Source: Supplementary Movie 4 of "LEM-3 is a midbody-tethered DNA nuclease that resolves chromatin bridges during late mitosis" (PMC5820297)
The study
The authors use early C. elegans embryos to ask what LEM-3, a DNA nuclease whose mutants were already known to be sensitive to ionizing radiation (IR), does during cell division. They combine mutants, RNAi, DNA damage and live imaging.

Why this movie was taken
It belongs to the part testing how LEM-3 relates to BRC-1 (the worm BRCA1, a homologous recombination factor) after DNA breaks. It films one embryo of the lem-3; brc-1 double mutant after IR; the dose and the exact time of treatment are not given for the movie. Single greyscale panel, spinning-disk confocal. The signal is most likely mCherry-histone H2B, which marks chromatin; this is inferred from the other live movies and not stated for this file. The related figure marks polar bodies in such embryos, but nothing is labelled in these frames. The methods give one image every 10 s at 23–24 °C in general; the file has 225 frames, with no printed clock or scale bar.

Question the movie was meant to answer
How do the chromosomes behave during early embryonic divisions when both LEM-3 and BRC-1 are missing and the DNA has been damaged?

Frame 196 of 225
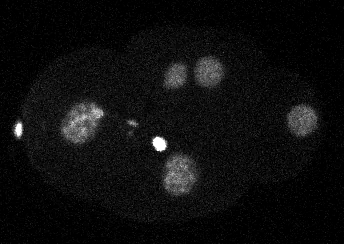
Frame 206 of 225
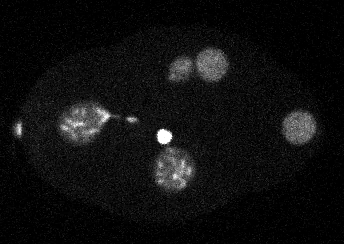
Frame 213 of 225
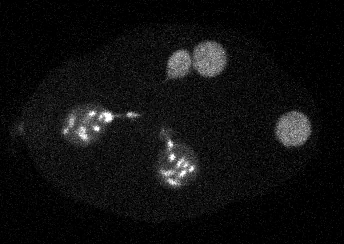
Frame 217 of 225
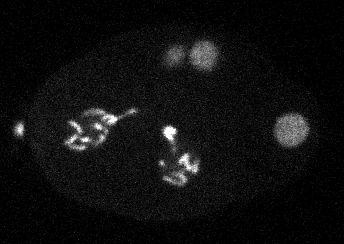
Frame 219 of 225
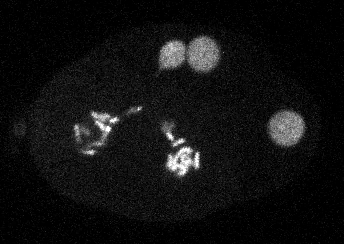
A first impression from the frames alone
The tether compacts on the mitotic ABa side while its presumed EMS end stays faint in interphase. Seen: the bead and strand are barely visible while ABa is in interphase. They become bright and sharply outlined as ABa condenses and opens its envelope (204-225). The tail on EMS's extra nucleus stays very faint, and both EMS nuclei remain smooth. Inference: the bead is exposed to ABa's mitotic cytoplasm and condensin. If the strand and tail are one link, a single piece of DNA spans two cells in different cell-cycle states, and compaction at one end could load the other end while it replicates. Part of the brightness change is focus.

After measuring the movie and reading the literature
Leftover DNA strand brightens as its cell divides
In one irradiated worm embryo, a DNA strand that probably remains from an earlier failed separation brightens and joins the chromosomes of the cell that is entering division while the neighbouring cell's nuclei stay smooth, but the movie does not show that the strand is still joined to that neighbour.

The decisive test went against the boldest part. The first reader proposed that one DNA tether spans two cells, compacting at its ABa end in mitosis while its EMS end stays in interphase. In 3 of 3 late frame sets the gap between strand tip and EMS's extra nucleus is no brighter than its flanks, although the same measure finds the thin interphase thread. A thin or out-of-plane link is not excluded, but a broken stub fits at least as well. Replication, load and condensin have no readout in a single-plane H2B movie.

What is seen, in one embryo: a bead beside ABa brightens 3.3-fold between 178-185 and 218-225. It is joined to ABa in 1 of 15 frames before 211 and 11 of 15 from 211 on. EMS, its extra nucleus and P2 stay smooth in 8 of 8 sampled frames. But the bead was already visible in interphase, the rise starts before envelope opening, and all nuclei roughly double, leaving 1.7-fold over P2. The EMS tail looks faint largely because of focus. Bead/ABa peak is steady, but bead/ABa total is not, and frame-to-frame changes track ABa no better than EMS.

The likely origin is the first-division bridge. Spots lie between AB's anaphase sets and the lagging P1 mass that becomes the extra nucleus. The spots fade around 153-157, so continuity is inferred.

The general idea repeats in 1 of 5 other movies opened. In Movie 3 (mcm-7 RNAi), the AB part of an AB-P1 bridge condenses as far as the LEM-3 focus while the P1 nucleus is smooth. The bridge looks continuous at 172 and is a thin thread later. Its P1-side stub also outshines the P1 nucleus, against a simple rule that the interphase end stays pale. Some automatic values in that movie are unreliable, so the images carry the claim. Movie 10 is unclear; Movies 5, 6 and 7 do not test it.

The paper marks this bridge and these micronuclei in Fig. 3g up to 1760 s and reports bridges persisting into the next division. I found no mention of unequal condensation. Its last panel has a polar-body star near the bead, which the tracking does not favour. The nearest outside work follows old bridges through the next mitosis in human cells (PMC7347108). That chromatin condenses in mitotic cytoplasm is established knowledge. What is left as new is small: an inherited bridge remnant condensing with its host cell, seen once in this condition. Z-stacks with membrane and phospho-H3 markers would decide continuity.

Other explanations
1. Focus and general brightening alone (0.15). For: all nuclei gain 1.6-2.0x, focus swings several fold, no stable focus period to correct for. Against: bead/P2 still rises 1.7x in best-focus frames; bead and strand join ABa.
2. Broken ABa-side stub or fragment with no link to EMS (0.6 as the state of the strand in 210-225; compatible with the main explanation). For: nothing above flanks in the gap, 3 of 3 sets. Against: the EMS tail persists; a thin, H2B-poor or out-of-plane thread would be missed.
3. The bead is polar-body material (0.07). For: the last panel of Fig. 3g has its polar-body star next to the bead. Against: small spots were there before the bright round body appears at about frame 161, and the bead joins ABa. In the 1560 s panel the star is by the bright body, which at 1760 s carries a micronucleus arrow, so the labels are not consistent.
4. Chromatin drawn from ABa into the strand rather than compaction in place (0.25, may coexist). For: summed flux rises, and bead/ABa total rises. Against: in one plane, compaction from other depths gives the same reading.
5. The interphase end stays uncondensed. Against: in Movie 3 the P1-side stub is also brighter than its nucleus (92 vs 47 at 158; 93 vs 61 at 188, where the nucleus's 95th percentile is 88; 134 vs 76 at 191).

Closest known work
Nearest: PMC5820297, the source (opened, passages and figures). Same embryo, bridge and micronuclei marked, bridges persisting into the next division. What is left as new: the ABa-side strand condensing in frames after the published panels, and the unequal condensation along the Movie 3 bridge, neither described in the passages read.
PMC7347108 (opened, passages; human cells): old bridges, broken or not, entering the next mitosis; mitotic DNA replication on stubs; micronuclei in 52-65% of divisions. Differs: no phase difference along one bridge in the passages read.
PMC8505897 (opened, passages): condensed bridges stretched and broken within mitosis.
PMC4521082 (opened, passages): replication and condensation coupling in worm embryos; mcm-7 bridges.
PMC3285610 (opened, passages): irradiated lem-3 embryos with bridges and extra chromatin from the second division.
PMC13743039 (opened, passages): lem-3 bridges between post-mitotic sister cells.
PMC11975286 (opened, passages): LEM-3 domains.
PMC6721583 (opening of abstract only): premature condensation in asynchronous micronucleated cells.

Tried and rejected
Stable focus period, to normalise depth: none found. Link from strand tip to extra nucleus: none above flanks in 3 of 3 sets, with a working positive control; ray search inconclusive. Detrended bead flux against ABa, EMS and P2: 0.33-0.37, not discriminating. A dark slit near x=148 suggests the strand tip stops near a cell boundary, but without a membrane marker this is not proof. The bright round body is saturated and was not used as a control. In Movie 3 the automatic measure misplaced the P1 nucleus in at least 176, 179 and 194 (discarded), and the AB-side maximum may include the polar body in some frames, so the AB claim rests on the images with the numbers as support. Correction to the earlier draft: the midzone movies opened were 6 and 7, not 7 and 9.

